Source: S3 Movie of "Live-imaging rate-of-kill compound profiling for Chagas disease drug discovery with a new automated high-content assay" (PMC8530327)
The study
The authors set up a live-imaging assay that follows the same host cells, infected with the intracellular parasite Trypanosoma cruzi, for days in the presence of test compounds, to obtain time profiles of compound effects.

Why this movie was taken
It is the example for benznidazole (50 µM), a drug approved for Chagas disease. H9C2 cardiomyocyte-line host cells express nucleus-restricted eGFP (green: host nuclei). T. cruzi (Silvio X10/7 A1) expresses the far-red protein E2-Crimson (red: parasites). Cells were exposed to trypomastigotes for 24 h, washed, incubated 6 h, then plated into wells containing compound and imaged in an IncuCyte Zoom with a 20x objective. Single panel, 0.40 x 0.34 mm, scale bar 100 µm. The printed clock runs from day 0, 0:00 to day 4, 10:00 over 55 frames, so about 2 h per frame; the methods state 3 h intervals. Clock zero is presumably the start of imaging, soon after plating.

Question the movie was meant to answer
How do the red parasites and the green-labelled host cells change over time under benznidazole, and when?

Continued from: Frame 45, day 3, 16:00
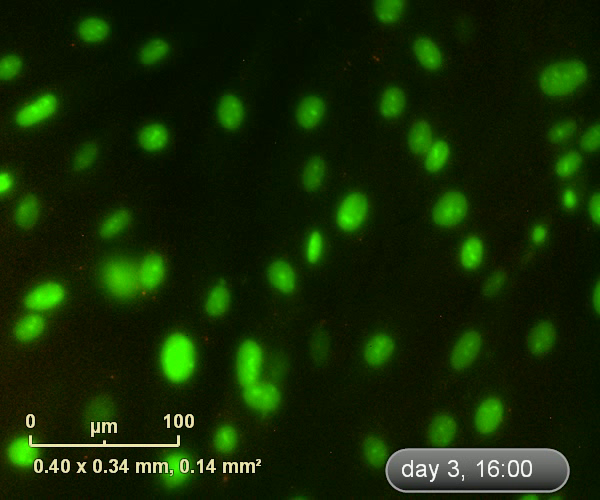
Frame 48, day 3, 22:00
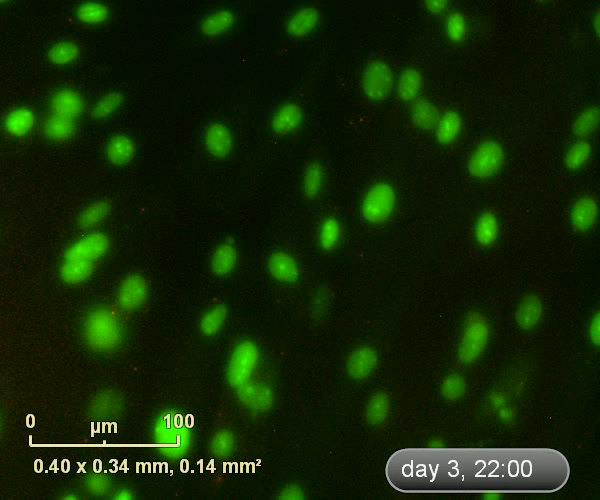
Benznidazole-treated hosts still attempt division, and one now shows signs of a damaged nucleus or faulty mitosis. At upper left, the long rod-shaped nucleus becomes broad and bilobed by 20:00, and at 22:00 two hazy eGFP bodies lie there about 17 µm apart, as expected of a cell late in mitosis, although two rounding neighbours cannot be excluded. At lower right, an intact-looking nucleus at 20:00 is no longer found at 22:00, and a cell roughly 45 µm away shows several small clumps in diffuse eGFP. If this is the same cell, nuclear fragmentation or a faulty mitosis is likelier than normal division, because no two clean daughters are seen.

The hazy host drifts about 40 µm and becomes rounder, still without daughters after 16 hours, so failed division or dying remains likelier than mitosis. Its E2-Crimson specks stay near the smooth-nucleated neighbour. The touching left-edge nuclei travel about 45 µm together, suggesting a binucleate cell or adherent pair. A compact nucleus appears in the lower centre by 18:00 and enlarges into an oval, as a daughter would, but its sister is not identifiable.

Parasite residue remains sparse, with no regrowth; a faint E2-Crimson haze lies against a lower-right host from 20:00, probably remains.

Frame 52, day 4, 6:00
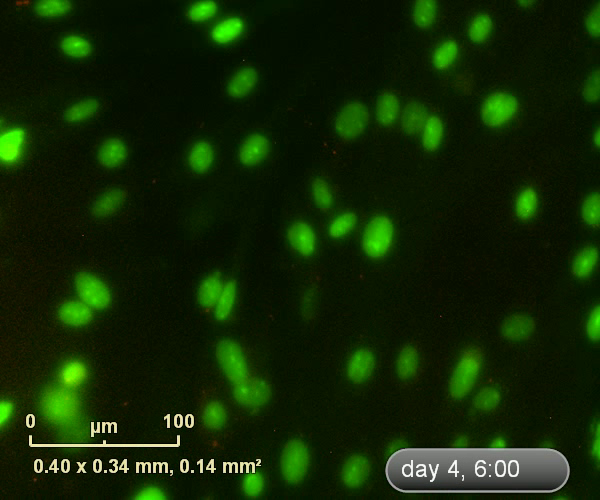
A host that still carries parasite residue is now rounding up, four days into benznidazole. The smooth-nucleated neighbour of the hazy cell moves against it by 2:00 with its E2-Crimson speck alongside. By 4:00 that oval is gone, and a compact, brighter eGFP body of about 17 µm lies there with E2-Crimson signal over it, still round at 6:00. This is probably the same cell, condensing as it dies or beginning an abnormal mitosis. The hazy host drifts about 55 µm and, 24 hours after turning diffuse, has no daughters, so it is probably dying.

The clumped lower-right cell condenses into one bright body within diffuse eGFP at 0:00, then gives two unequal bodies about 26 µm apart with small satellites at 2:00. The larger is a smooth oval with a fragment beside it by 6:00. A faulty division leaving micronuclei fits this at least as well as nuclear breakdown. The hazy pair at upper left is gone by 0:00, and bright, compact nuclei lie nearby, compatible with daughters but not securely linked.

Healthy hosts stay deformable: one nucleus narrows to about 8 µm while passing between neighbours and comes to lie beside the blebbed nucleus. The touching left-hand pair swivels without separating, so a binucleate or adherent pair remains possible. Parasites show no regrowth.

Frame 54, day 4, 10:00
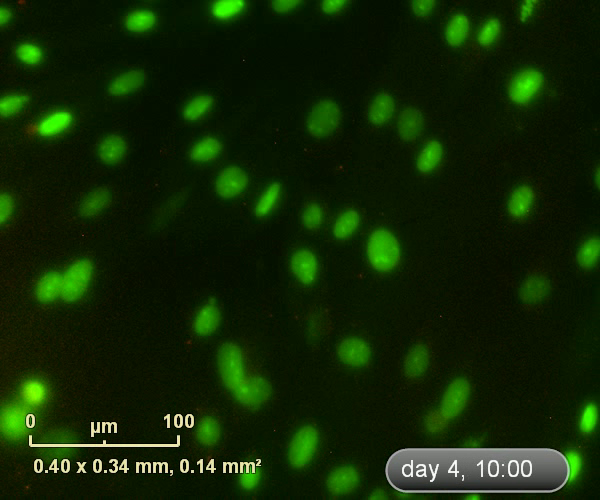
Four days into benznidazole, the host population is still mostly smooth-nucleated and motile, and the parasite residue has not regrown. The slender nucleus passes the blebbed one by 8:00 and travels about 75 µm by 10:00, still narrow. The touching left-hand pair swivels further without parting, strengthening the binucleate or adherent-pair reading.

The rounded host with E2-Crimson stays compact and drifts about 30 µm alongside the hazy host. Neither re-spreads or yields daughters, so both are probably dying and loosely attached. The lower-right cell with the abnormal nucleus shows a dim oval with one small fragment at 8:00, then is no longer clearly identifiable at 10:00, so its fate is open. A clumpy eGFP body appears at the top edge, where mitosis and nuclear breakdown cannot be separated.

An E2-Crimson patch at upper left stays with its bright host. Compared with the roughly 190 parasites visible at the start, only a handful of faint specks and hazy patches remain, consistent with blocked replication and clearance; fluorescence cannot prove sterilisation.

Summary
*T. cruzi* amastigotes lived in the cytoplasm of H9C2 hosts, while benznidazole, activated by a parasite nitroreductase in earlier work, was expected to injure them selectively. At 0:00, about 190 separate E2-Crimson bodies ringed or capped many nuclei, unevenly between hosts. Their number fell from the first hours, to about 135 by 8:00, 115 by 12:00, 50 by 20:00 and 30 by day 1, 6:00. Large groups moved by crawling hosts masked the early loss. About 20 remained at day 1, 12:00 and around 10 at day 2, 0:00. The residue never regrew, probably reflecting blocked replication and breakdown.

Some infected hosts rounded up or filled with diffuse E2-Crimson from about day 0, 14:00 to day 1, 12:00, and some probably died. Most kept smooth nuclei and moved, and a few divided, most clearly on day 2, 10:00–16:00 and day 3, 14:00–16:00. Late abnormalities included a host with diffuse eGFP from day 3, 6:00 that produced no daughters, and a cell with a clumped nucleus from day 3, 22:00 that may have divided faultily. About 40 nuclei stayed in the analysed area throughout.

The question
Largely answered. Parasites decline without an initial rise: about 40% of the visible bodies are gone by 12 h, three quarters by 20 h and about 90% by 36 h, followed by sparse residue to day 4, 10:00. In the study's vehicle-treated movie the same count doubles by 12 h, triples by 20 h and parasites then fill many hosts, so the loss here can be attributed mainly to treatment, with one field per condition. Nifurtimox gives a similar fall. Hosts remained numerous, mostly motile and sometimes dividing, with isolated deaths or abnormalities. Because cells crossed the field's edges, nuclear counts do not measure proliferation. From day 2, 18:00, a higher E2-Crimson background, also seen in the vehicle and nifurtimox movies, makes faint residue harder to judge. Crowded parasites merge, so counts are minimum values, and fluorescence cannot separate dead from non-dividing parasites or prove sterilisation.

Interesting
First, faint E2-Crimson specks accompanied some hosts for days without multiplying. They may be undegraded remains or dormant parasites; in other cells, amastigotes surviving benznidazole were non-replicating and resumed growth about 9–11 days after the drug was removed (PMC10681306). I am fairly confident the specks persisted, but not about viability. Drug washout with long follow-up, plus a replication-dilution dye, would test this.

Second, some infected hosts rounded during the main parasite decline, and one round body carried parasite signal around for over a day. Host death and detachment may therefore contribute to apparent killing. I am moderately confident. Tracking parasites per host with a death marker, in treated and untreated wells, would separate this from intracellular clearance.

Third, two touching nuclei merged on day 3 into one diffuse eGFP body without daughters for over a day, while two members of a pale trio apparently stayed joined to the end. Binucleate cells and failed mitosis are plausible, but my confidence is low. Membrane and chromatin labels, with infected and uninfected cells each given drug or vehicle, would distinguish infection, drug and cell-line causes.

